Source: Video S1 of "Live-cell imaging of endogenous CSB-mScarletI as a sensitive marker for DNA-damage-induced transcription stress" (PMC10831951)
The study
The authors use CRISPR-Cas9 to tag the repair proteins CSB and UVSSA at their own genes with red fluorescent mScarletI in human HCT116 colorectal cancer cells, and study how these proteins behave in living cells with and without DNA damage.

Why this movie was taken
It shows raw images of fluorescence recovery after photobleaching (FRAP) in one CSB-mScarletI cell, untreated if Video S1, UV-C irradiated (4 J/m2) if Video S2. Red is CSB-mScarletI. The single panel is a narrow strip (512 × 16 lines) across the nucleus. By the methods, CSB strips are imaged every 0.4 s: 5 frames before bleaching, 2 bleach frames at 50% laser power, then 30 frames afterwards. No clock or scale bar is visible in the frames seen; the file repeats many frames, so frame number is not real time.

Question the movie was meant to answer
How does the CSB-mScarletI signal in the strip change over time around the bleach, and how mobile is the protein in this cell?

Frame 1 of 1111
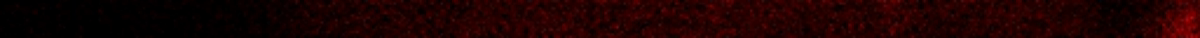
The living HCT116 nucleus here holds CSB made from its own gene and fused to mScarletI, so the signal reports CSB at about its natural abundance. CSB is a Swi2/Snf2-family ATPase that starts transcription-coupled repair. From other work, it probes RNA polymerase II in brief encounters and stays longer when the polymerase stalls at a lesion, where it helps recruit CSA, UVSSA and TFIIH. The bleach will destroy mScarletI in part of the nucleus without removing CSB. Unbleached molecules moving in will then refill that region, quickly if most CSB diffuses freely and more slowly or incompletely if much of it is held on chromatin-bound polymerase.

For now CSB looks to be in its unbleached steady state: mScarletI signal is weak and grainy but spans the nucleus with no depleted band. The graininess is probably mostly photon noise from a scarce protein, so it cannot be read as repair foci. Signal fades out beyond one nuclear edge, fitting a nuclear protein. Past the other edge, a dark gap precedes a brighter patch, probably a neighbouring nucleus with more CSB in focus, though bright cytoplasmic material is possible. Nothing in this single frame tells whether the cell was UV-irradiated.

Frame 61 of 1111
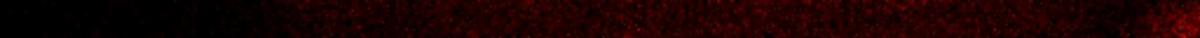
CSB still spans the nucleus with no depleted band, and its edges stay put within noise, but mScarletI has slipped to about 6% below the first image. That is a small loss, either because low-power imaging is already removing or darkening some fluorophore or because focus has moved slightly; CSB leaving the nucleus this fast is unlikely. Individual CSB molecules are probably diffusing and briefly engaging polymerase throughout, but a uniformly labelled population hides that exchange, so the profile says nothing yet about mobility.

The fine grains rearrange between distinct images instead of persisting at fixed sites. That supports the earlier reading that they are mostly photon noise from a scarce protein, not stable CSB clusters. The brighter structure beyond the dark gap stays in place but is also a little dimmer, still consistent with a neighbouring nucleus.

If the file holds each of the 37 images for about 30 frames, this interval covers only about 0.8 s, within the five baseline images. The baseline is usable as a reference for the bleach, though not perfectly flat.

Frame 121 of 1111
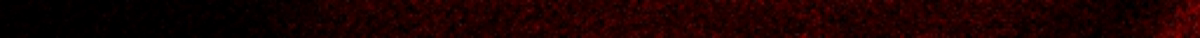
CSB still fills the nucleus with no bleached band, so there is no local depletion from which its mobility could be read. The overall mScarletI level keeps slipping, to about 9% below the first image, and the loss is spread along the nucleus. That fits a gradual imaging loss or a slight focus change better than CSB redistributing. The interval contains essentially one change of image, after which the grains have rearranged while the broad nuclear distribution stays the same. This again favours photon noise from a scarce protein over CSB held in stable clusters, although CSB molecules are probably still exchanging unseen between the nucleoplasm and polymerase.

The bright structure past the dark gap has dimmed further and shows a slightly different outline, with its near margin a little farther from the measured nucleus. Slight specimen or focus movement, or the same imaging loss, is likelier than redistribution of CSB, and it does not settle whether this is a neighbouring nucleus. With about 30 file frames per image, this is around the fourth of the five baseline images, so the bleach should be close.

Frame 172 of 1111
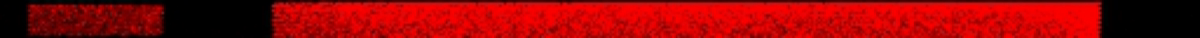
Bleaching of CSB-mScarletI has begun. The sudden brightness reports stronger excitation, not more CSB: at 50% laser power, each intact mScarletI emits far more before it is destroyed. The fifth baseline image still showed weak signal across the nucleus, by then about 12% below the first, so the baseline was fading gently before bleaching appeared in a single step. The dark ends, including the neighbouring structure, mean the laser is gated off there, so no CSB was lost. The small patch beyond the nucleus is probably a background region, its weak signal coming from autofluorescence or out-of-focus light.

The lit region spans nearly the whole measured width of the nucleus. This corrects my expectation of a dark band within it: the strip itself is being bleached, so recovery must come mainly from unseen CSB in nucleoplasm on either side. Within the strip, signal is smoothest along one long edge and grainier toward the other, perhaps because mScarletI is already bleaching as the lines are scanned. Near-saturation hides the amount lost, and mobility is still unread.

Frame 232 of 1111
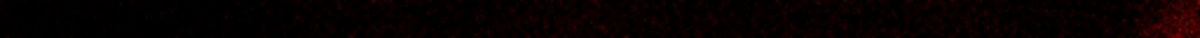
The bleach has destroyed most of the mScarletI in the strip, while the CSB molecules presumably remain there, now invisible. During the second high-power pass the nucleus shone less intensely and more grainily than in the first, the direct sign that fluorophore was being lost; the patch outside the nucleus barely dimmed, supporting background rather than CSB. Back at low power, the nucleus keeps only sparse, weak grains, well below baseline but slightly above the area outside it. The bright structure next to it, spared by the laser, still glows, so the loss is local bleaching rather than a general drop in detection.

The residue could be incompletely bleached CSB, out-of-focus signal, or fast-diffusing CSB that entered from the nucleoplasm beside the strip within the first fraction of a second. Only one distinct post-bleach image has appeared, so this is the starting level for recovery, with no refilling yet measurable and freely diffusing CSB not yet distinguishable from polymerase-bound CSB.

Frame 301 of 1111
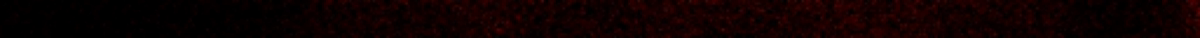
Unbleached CSB is now probably refilling the strip. mScarletI signal rises across the whole nuclear width between the first and second post-bleach images, from about a fifth to nearly half of its baseline level, while the area beyond the nuclear edge stays dark. The third image adds a smaller but clear gain, to nearly 60%. At 0.4 s per image, most of this rise takes only one interval. Such speed fits freely diffusing or only briefly bound CSB entering across the strip's long edges from adjacent nucleoplasm, as does a rise all along the strip instead of inward from its ends. Some mScarletI returning from a reversible dark state could also contribute.

The neighbouring structure dims and its margin retreats in the same step, so brighter detection overall cannot explain the rise. It is therefore a poorer reference than I treated it; a small specimen or scan shift is likelier than CSB loss there. Slow or polymerase-bound CSB cannot yet be judged; that needs the later plateau.

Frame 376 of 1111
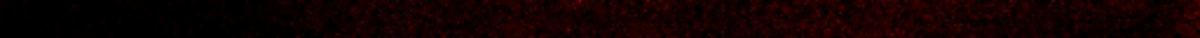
Refilling of the strip is slowing but continues: over three new images, or 1.2 s, CSB-mScarletI climbs from nearly 60% to about two thirds of its baseline level. The gain shrinks at each step, clear at the first and barely beyond flicker by the third. A patch near mid-nucleus brightens and dims again, so local change stays within flicker although the nuclear total rises.

A fast step followed by ever smaller gains is what a mostly mobile CSB pool would give as it approaches balance with the nucleoplasm beside the strip. The rise is slow enough for brief binding to chromatin or polymerase to contribute, although diffusion and photophysics cannot be separated from it here. The pool left unbleached is also reduced, so a plateau below baseline would not by itself prove immobile CSB.

Grains again rearrange with each image and the nuclear edge shows no steady shift, so neither stable clusters nor an inward-moving front is visible. The gap before the neighbouring structure fills steadily to about its baseline brightness. It lies at the margin of the bleached region, so slight movement or focus change of either nucleus is a likelier cause than CSB crossing between cells.

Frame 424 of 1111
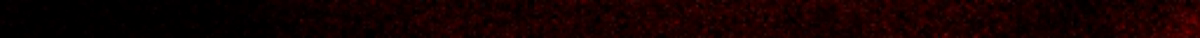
CSB refilling has reached a near-plateau on this short timescale: the two new images, about 0.8 s, bring no gain in nuclear mScarletI beyond flicker. The first looks slightly smoother and the second grainier, with no front advancing from either nuclear edge. Freely diffusing CSB has probably already mixed with the nucleoplasm beside the strip. Any further gain would then depend on bleached molecules leaving chromatin or polymerase and being replaced by unbleached ones, a rise that could be too slow to see over two noisy images.

The neighbouring structure has brightened again and its margin stands out in both new images, while the nucleus stays level. Its earlier dimming was therefore not lasting loss of CSB, which supports a small specimen, focus or scan shift. The same shift could disturb the nuclear signal slightly, so the lack of slow recovery cannot yet be taken as an immobile fraction.

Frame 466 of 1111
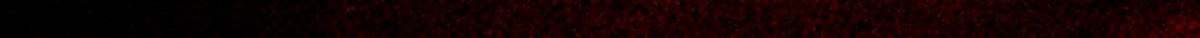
CSB stays at its near-plateau: the one new image in this interval (about 0.4 s) brings no rise in nuclear mScarletI beyond flicker. Its grains rearrange while the broad distribution holds. That is what a freely diffusing pool already mixed with the adjacent nucleoplasm would look like, with any CSB held longer on polymerase or chromatin adding too little per image to see. By the file's frame count, this is roughly 3 to 4 s after the bleach, too early to call the remaining deficit immobile.

The neighbouring structure dims slightly and the dark gap before it partly fills, while the nucleus's opposite edge looks marginally fainter. The neighbour has now faded and recovered before, so this is more likely noise or slight specimen or focus movement than CSB crossing between cells. It remains an unreliable reference for small changes in recovery.

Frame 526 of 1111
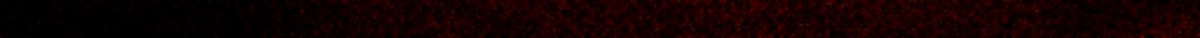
CSB remains at its near-plateau: across two new images, about 0.8 s, nuclear mScarletI gains nothing beyond flicker and its grains rearrange again. Some four seconds after the bleach by frame count, the level has now held for several images. That supports a fast, largely diffusing CSB pool that finished mixing with the adjacent nucleoplasm early. Molecules held longer on polymerase or chromatin are probably still exchanging, but too few or too slowly to show in this scarce, noisy signal.

The neighbouring structure fades over both images until its margin is hard to pick out, while the measured nucleus keeps its level. The nucleus's far edge does not move outward; if anything it draws in very slightly, barely beyond its own flicker. A small shift or focus change that moves the neighbour's margin out of the strip therefore remains possible, as does noise, though gradual bleaching of the neighbour by imaging is also possible if it fails to brighten again.

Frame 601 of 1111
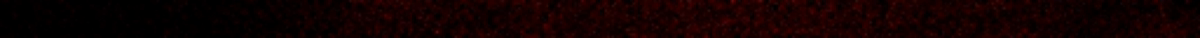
CSB stays at its near-plateau: over two new images, about 0.8 s, nuclear mScarletI rises no further than flicker and the far nuclear edge holds within noise. About five seconds after the bleach by frame count, the fast pool has probably long since mixed with the adjacent nucleoplasm. Slower exchange of CSB on polymerase or chromatin could continue below the noise, so the level still gives no immobile fraction.

The neighbouring structure has not brightened again but fades further, with its remaining signal concentrated toward one long edge of the strip. That uneven loss fits a slight shift or focus change of a curved nuclear margin better than uniform bleaching, though imaging may also be wearing down its mScarletI. If imaging is bleaching the measured nucleus too, it could hide a small continuing recovery there.

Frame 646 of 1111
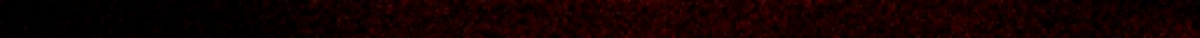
CSB holds its near-plateau: across two new images, about 0.8 s, nuclear mScarletI neither rises nor falls beyond flicker, while its grains rearrange again and the nuclear edge stays put within noise. At nearly six seconds after the bleach by frame count, the level has been flat for much longer than the initial rise took. That strengthens the picture of a fast, mostly diffusing pool that mixed early with the nucleoplasm beside the strip. If a sizeable fraction were leaving polymerase or chromatin within a few seconds, a gradual climb should be starting to show. A small or more slowly exchanging bound fraction remains possible, as does a slight recovery offset by bleaching during imaging.

The neighbouring structure stays faint, with no return of its sharp margin, so it still cannot separate imaging bleaching from a small shift or focus change.

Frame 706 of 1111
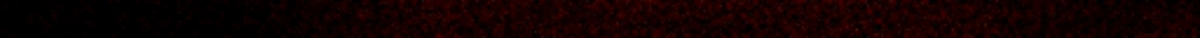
CSB stays on its near-plateau: over two new images, about 0.8 s, mScarletI across the nucleus gains and loses nothing beyond flicker, and no front moves in from either edge. By frame count this is almost seven seconds after the bleach. The quick pool has probably been mixed with the adjacent nucleoplasm for several seconds, so entry of diffusing CSB into the strip is now balanced by exit. CSB released from polymerase or chromatin would still be swapping bleached for unbleached molecules, but any net gain remains smaller than the noise or is offset by imaging bleaching.

Grains and small dark spots near the nuclear side of the gap change completely from one image to the next, so they do not mark lasting clusters or CSB-free compartments. The gap itself looks a little darker again and the neighbouring structure stays faint, which adds no evidence about CSB mobility.

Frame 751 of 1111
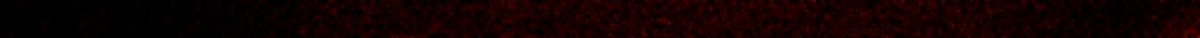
CSB in the measured nucleus stays at its near-plateau: the one new image in this interval, about 0.4 s, shows no mScarletI gain beyond flicker and no change in the broad nuclear distribution. Roughly seven seconds after the bleach by frame count, entry and exit of diffusing CSB are probably still balanced, with any slower exchange on polymerase or chromatin hidden in the noise.

The neighbouring structure brightens again in a single step, mostly in the corner along one long edge of the strip, and the dark gap before it is clearer. Its long fade was therefore not simply permanent bleaching by imaging, which I had left open; a curved nuclear margin moving slightly in and out of the strip or focus fits better. That makes imaging loss a less convincing explanation for the flat nuclear level, though it does not exclude it, and the neighbour is still no reliable reference.

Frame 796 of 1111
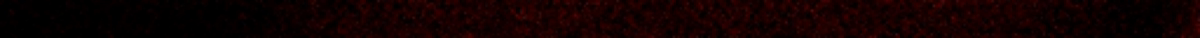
CSB stays on its near-plateau: across two new images, about 0.8 s, mScarletI over the nucleus as a whole climbs no further than flicker, nearly eight seconds after the bleach by frame count. In the first image, a small patch in the half of the nucleus nearer the neighbour looks brighter, but it is gone in the second. CSB gathering at stalled polymerase would be expected to outlast a single image, so this is most likely photon noise from a scarce protein, although a very brief local fluctuation cannot be excluded. Diffusing CSB is probably still entering and leaving the strip in balance, with any polymerase-bound exchange too small or slow to detect.

The neighbouring structure retreats to the very end of the strip and the gap before it widens, so its last brightening was also temporary. This again fits a margin shifting slightly in position or focus, and says nothing about CSB mobility in the measured nucleus.

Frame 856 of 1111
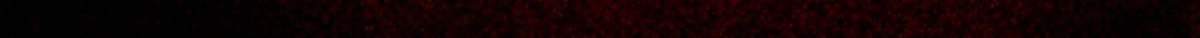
CSB stays on its near-plateau in this nucleus. Two new images, about 0.8 s, bring no lasting mScarletI gain: the half nearer the neighbour looks slightly fuller in the first and falls back in the second, and the total stays within flicker. By frame count this is between eight and nine seconds after the bleach, so the freely diffusing pool has probably been balanced with the adjacent nucleoplasm for most of the recovery period. Continued flatness argues against a large CSB fraction being released from chromatin or polymerase over these seconds, unless imaging bleaching offsets its return. It cannot distinguish a small, slowly exchanging fraction from none.

The grains seen mid-nucleus are replaced in each new image, so no CSB accumulation persists at a fixed site. The neighbouring structure remains a faint trace at the strip's end and the gap before it shows no lasting change, adding nothing about mobility.

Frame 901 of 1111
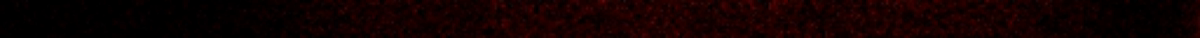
CSB stays on its near-plateau: the one new image in this interval, about 0.4 s, brings no gain in nuclear mScarletI beyond flicker and no shift in the nuclear edge. By frame count this is about nine seconds after the bleach, so unbleached CSB is probably still entering and leaving the strip in balance, while any exchange on polymerase or chromatin remains too small or slow to see in a single step.

The grains, including a few slightly brighter ones in the half nearer the neighbour, changed once and then stayed fixed only because the file repeats that image. Their persistence therefore does not indicate CSB held at repair sites. The neighbouring structure remains a faint trace at the strip's end, so it adds nothing new about imaging loss or mobility.

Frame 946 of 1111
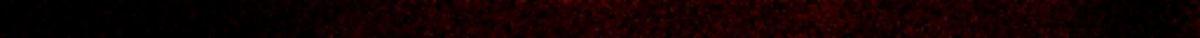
CSB stays on its near-plateau: two new images, about 0.8 s, bring no clear rise in mScarletI across the nucleus as a whole, close to ten seconds after the bleach by frame count. A small area in the half nearer the neighbour looks fuller in the second image, but local gains of this size have come and gone before, so photon noise is likelier than CSB gathering on stalled polymerase. Entry and exit of diffusing CSB probably remain balanced, with bound exchange still below detection.

The far nuclear edge looks slightly drawn in, while signal at the edge facing the neighbour reaches a little farther into the gap. If real, both edges moving the same way would fit a slight shift of the nucleus along the strip better than CSB moving within it, but the displacement is barely beyond noise. Such a shift would carry bleached and unbleached CSB along together and would not count as recovery.

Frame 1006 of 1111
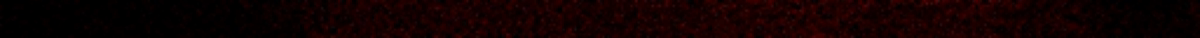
CSB stays on its near-plateau: two new images, about 0.8 s, show no rise in mScarletI across the nucleus, between ten and eleven seconds after the bleach by frame count. Part of mid-nucleus, on the side away from the neighbour, looks slightly dimmer in both images. The dip is only about the size of local flicker and the nuclear total holds, so it cannot be read as CSB leaving or as imaging loss. Entry and exit of diffusing CSB are probably still balanced, with exchange on polymerase or chromatin too small or slow to detect.

The fuller area I noted in the half nearer the neighbour has not persisted as a distinct patch, which favours photon noise over CSB held on stalled polymerase. The far nuclear edge has moved back outward, and the edge facing the neighbour no longer reaches as far into the gap. The possible displacement was therefore not lasting drift, but noise or a slight back-and-forth movement of the nucleus, neither of which reports on CSB mobility.

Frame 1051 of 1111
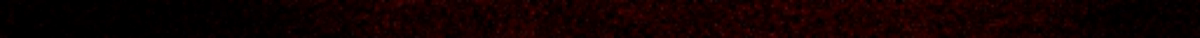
CSB stays on its near-plateau: the one new image in this interval, about 0.4 s, leaves mScarletI across the nucleus level within flicker, roughly eleven seconds after the bleach by frame count. Mid-nucleus remains slightly uneven but shows no progressive dimming, so there is still no clear sign of CSB leaving or of cumulative imaging loss. Diffusing CSB is probably still entering and leaving the strip in balance, as it has for most of the recovery.

The recording is almost over, so only CSB exchange within about this time could have shown itself. A fraction held on polymerase or chromatin for tens of seconds would look just as flat and remains untested. In the half nearer the neighbour, grains rearrange once and then persist only because the image is repeated, so they do not mark bound CSB. The neighbouring structure is barely detectable and adds nothing about mobility.

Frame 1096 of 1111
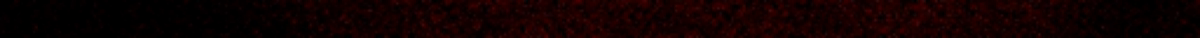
CSB ends the recording on its near-plateau: two new images, about 0.8 s, bring no lasting mScarletI gain across the nucleus, close to twelve seconds after the bleach by frame count. In the first, a band in the half nearer the neighbour brightens, with one bright grain inside it, but both are gone in the second. Because the file repeats each image, the band was really seen only once. CSB held on stalled polymerase should usually outlast that, so noise or a passing fluctuation is likelier than repair-site binding.

Over the whole movie, CSB signal in the strip fell sharply at the bleach, rose mostly within the first second or so, then stayed level. That fits a largely mobile pool mixing quickly with nucleoplasm beside the strip. The residual deficit cannot be called immobile CSB without correcting for the pool lost to bleaching, and this movie alone does not show whether the cell was UV-irradiated.

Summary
CSB probes RNA polymerase II in brief encounters and, from other work, binds longer at polymerase stalled on a lesion (PMC11381366). FRAP reads this indirectly: CSB molecules whose mScarletI is destroyed stay in place, and unbleached CSB must exchange with them. At baseline (frames 1 to about 150, five images, 2 s), CSB filled the nucleus weakly, without lasting clusters, while its signal slipped about 12%. Two high-power passes (frames about 152 to 211, 0.8 s) bleached the whole nuclear width within the strip, leaving about 18% of the mean baseline signal (frame 232). Signal then rose evenly along the nucleus, to 47% one image (0.4 s) later, 57% by frame 301 and 67% by frame 376, as expected if CSB enters from nucleoplasm beside the strip. From about frame 400 to frame 1096, roughly 3 to 12 s after the bleach, it stayed near 69%, with no further climb and at most a slight decline. These are displayed brightness values, so the percentages are approximate.

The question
Partly answered. CSB-mScarletI falls sharply at the bleach (frame 232), makes about three quarters of its recovery by the third post-bleach image (frame 301) and nearly all of it within about 2 s, then holds (frames 601, 856, 1096). This supports a substantial mobile pool and makes a wholly immobile one unlikely. The later level is flat, so slow release over several seconds is not seen, unless imaging loss offsets it. The movie does not give an immobile fraction: the deficit mixes bound CSB, the pool lost to bleaching and imaging loss. CSB bound for tens of seconds would not exchange within the recording. The companion movie, another single cell, returns to only about 45% of baseline after a deeper bleach. That difference is in the direction expected if the companion were the irradiated cell, but one cell each cannot assign treatment; the same laboratory's published analysis compares irradiated cells with the average of untreated ones (PMC11381366).

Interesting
1. The fast early rise could be CSB diffusion, or partly mScarletI returning from a dark state. Signal faded about 3% per image before the bleach but hardly at all on the plateau, and the companion cell does the same. This would fit a reversible dark state, or slow recovery offsetting continued loss. GFP shows such a fast reversible component, which can inflate FRAP (PMC4169462); mScarletI tested as non-photochromic in yeast (PMC6381139). Diffusion remains likelier, with moderate confidence. The same bleach in fixed cells should abolish diffusion and leave reversible photophysics, with fixation effects controlled.

2. The missing signal, about 30%, may reflect polymerase-bound CSB or a depleted pool. The strip is only about one twentieth as tall as the nucleus is wide, so the bleached area itself is a small share of a roughly round nucleus. CSB passing through during the 0.8 s bleach, light bleaching above and below focus, and the baseline fading would add to the loss. Confidence in either cause is low. Imaging the whole nucleus before and after would measure the lost pool; longer recoveries, with and without transcription inhibition or UV, would test binding.

3. The adjacent structure starts brighter than the measured nucleus and is almost gone by frame 1096, after fading and recovering more than once. If it is a nucleus, CSB abundance may vary between cells, but focus or overlap could explain it. Its margin probably moved; imaging loss may contribute. Confidence is low. Whole-cell stacks with DNA and cell-cycle markers would test abundance, and full-field time-lapse would test movement.

